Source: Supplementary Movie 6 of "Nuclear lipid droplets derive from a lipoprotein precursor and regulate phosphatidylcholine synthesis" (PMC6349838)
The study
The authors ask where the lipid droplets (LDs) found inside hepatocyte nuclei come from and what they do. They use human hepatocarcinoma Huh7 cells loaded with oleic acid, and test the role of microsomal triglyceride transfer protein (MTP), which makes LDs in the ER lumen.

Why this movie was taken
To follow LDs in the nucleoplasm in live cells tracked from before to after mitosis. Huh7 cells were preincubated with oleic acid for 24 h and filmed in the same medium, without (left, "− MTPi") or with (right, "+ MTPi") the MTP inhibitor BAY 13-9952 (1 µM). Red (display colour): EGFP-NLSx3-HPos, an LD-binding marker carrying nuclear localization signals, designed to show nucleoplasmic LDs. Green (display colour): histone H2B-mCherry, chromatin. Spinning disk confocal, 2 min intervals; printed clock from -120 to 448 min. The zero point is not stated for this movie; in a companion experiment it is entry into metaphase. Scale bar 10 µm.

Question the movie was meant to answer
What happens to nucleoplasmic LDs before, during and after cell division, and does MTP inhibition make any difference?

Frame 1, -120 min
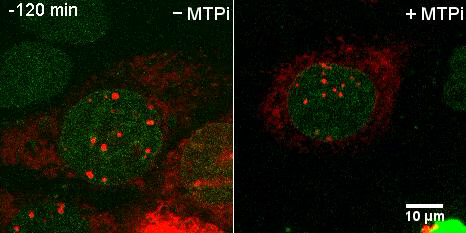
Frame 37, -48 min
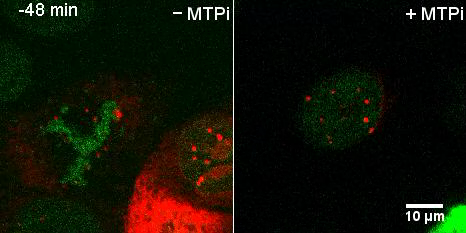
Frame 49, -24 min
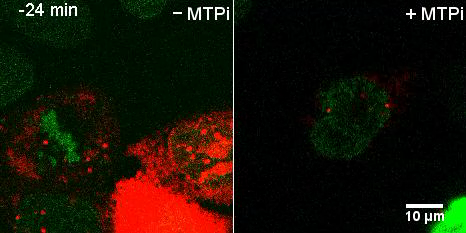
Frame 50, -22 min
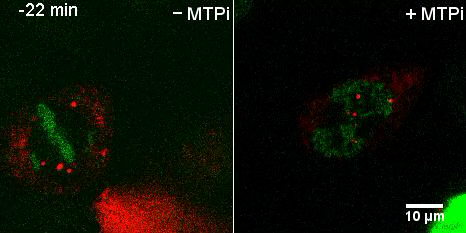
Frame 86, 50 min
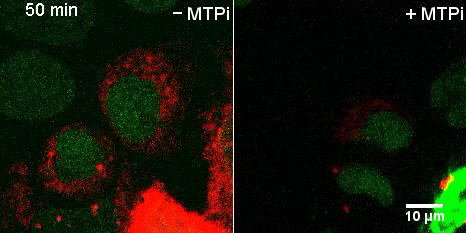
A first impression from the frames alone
Long marker-positive streak and patch inside a neighbour's nucleus, with a compact droplet at the streak's end. This neighbour's nucleus contains a moderately labelled, elongated body roughly 8-10 µm long and a broader patch above it. A brighter compact spot sits at the inner tip of the streak from -120 min through about -40 min, and several round droplets lie nearby at -56 to -40 min. No note explains these structures. The streak keeps its shape and place for well over an hour and looks relatively poor in H2B. It could be a deep nuclear-envelope invagination carrying ER or cytoplasm. A droplet at its tip is then what one would expect if lipid is delivered along such a channel. It could equally be an elongated nucleolus binding the basic NLS repeats, with a droplet touching it. Both readings matter: one shows a possible route into the nucleus, the other shows a marker pool that is not lipid.

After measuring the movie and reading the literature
Unexplained marker-rich bodies inside one cell's nucleus
In one untreated liver-type cell at the picture's edge, a marker meant to show fat droplets also fills a long streak and a patch inside the nucleus; what they are cannot be settled from this movie, the two leading possibilities being nucleoli and a fold of the nuclear envelope.

The deciding tests are missing: there is no nucleolar, lamin or ER marker and no z-stack for this cell, and the one nucleolar test I could run went against the reading I favour. The identity of these structures is open.

The structures themselves are real, in one nucleus. In the untreated panel, the right-hand neighbour's nucleus holds a diffuse red streak about 9 by 3 um and a broader patch across frames 1-49. The streak is 2-3 times brighter than nucleoplasm and exceeds nearby cytoplasm in 4 of 4 time windows. A brighter spot sits on its left end in 22 of 25 sampled frames. A saturated neighbour adds nothing to green, so bleed-through is excluded. One of six nuclei examined shows this by eye; elongated objects thresholded elsewhere look like merged droplets.

The first description needs correction. The spot is not shown to be at an inner tip: the streak's left end is a median 0.9 um from the visible margin, and the other end leaves the picture. Histone is not low within the red mask; a shallow low band is displaced by about 1 um and would align only with a channel offset I could not calibrate. The streak changes width and tilt at frames 31-33, when focus evidently shifts.

I lean to nucleoli holding free marker (about 45%). The reporter carries three basic localization sequences, this nucleus has about three times the followed cell's diffuse signal, and both bodies outshine cytoplasm. Against this, 0 of 7 measurements of histone-poor holes in two other nuclei show comparable enrichment at zero offset, the authors' marker images show none, and a third red band has raised histone. Lower expression might explain the first two; that is untested.

An envelope fold is nearly as likely (about 38%). The end lies near the margin, a wedge seen later in the same cell's nucleus meets the edge, and LBR folds of similar length occur in Movie 4. Against it, the wedge is also brighter than cytoplasm in 5 of 5 windows, and the patch is not tube-like.

Lipid delivery along a channel is not supported: no droplet is seen to move along the streak, and contact was not tested against chance. The paper does not mention or show these bodies. Droplets in envelope invaginations and nucleolar partition of basic proteins are known. What remains is narrow: in this one strongly labelled nucleus, not all of the marker signal is in round droplets.

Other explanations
1. Envelope fold or invagination with ER/cytoplasm, about 38%. For: streak end a median 0.9 um from the margin; later wedge meets the edge; marker labels cytoplasm and faintly the rim; LBR folds of similar length in Movie 4 daughters. Against: brighter than cytoplasm in 4 of 4 windows and, for the wedge, 5 of 5; the patch is not tube-like; the paper finds type II NR LDs scarce and marker segregated from LBR. Untested: no membrane marker.
2. Cytoplasm above or below the nucleus, or an overlapping brighter cell, about 9%. For: shape changes with focus. Against: seen before and after the focus change, with brightness above this cell's cytoplasm. Untested: no z.
3. Marker aggregate or merged/out-of-focus droplets, about 8%. For: strong expression; arc-like droplet clusters in the lower-left nucleus; elongated thresholded objects elsewhere. Against: dimmer and more diffuse than droplets.
4. Noise, compression or bleed-through, under 1%.

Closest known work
Nearest opened: PMC6349838 itself: same cells, marker and movie; type I/II NR described, nothing on marker-filled bodies. What is left as new is only that 1 strongly labelled nucleus has extended marker-rich bodies that are not round droplets.
PMC10133345 (opened): EM of patient liver separates nucleoplasmic LDs from cytoplasmic LDs in type II NR; same idea as the fold reading, fixed tissue, no marker pool. Its references include Thoenes 1964, 'Fat in the nucleolus' (title only).
PMC8846306 (opened): review of nuclear LD biogenesis; raises LDs trapped in envelope invaginations.
PMC9659390 (opened): basic residues give nucleolar partition, helped by an NLS; trypanosome, not this reporter.
PMC9243388 (abstract only): NR types and folds. PMC2668802, PMC3596294 (abstracts only): basic clusters and mammalian nucleoli.

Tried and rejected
Low H2B as proof of nucleolus or channel: the red mask has normal H2B and the low band is displaced. Channel-offset calibration: inconsistent, best offsets from -6 to +6 px. Green reading of the later wedge: body 40-52 against nucleus 30-33, i.e. not low, but contaminated by the panel border. General nucleolar staining: 0 of 7 hole measurements in 2 other nuclei match. Bleed-through: rejected. Droplet contact more often than chance: not tested; by eye at frame 35 about seven compact spots are visible, one at the streak's end and one at the patch.

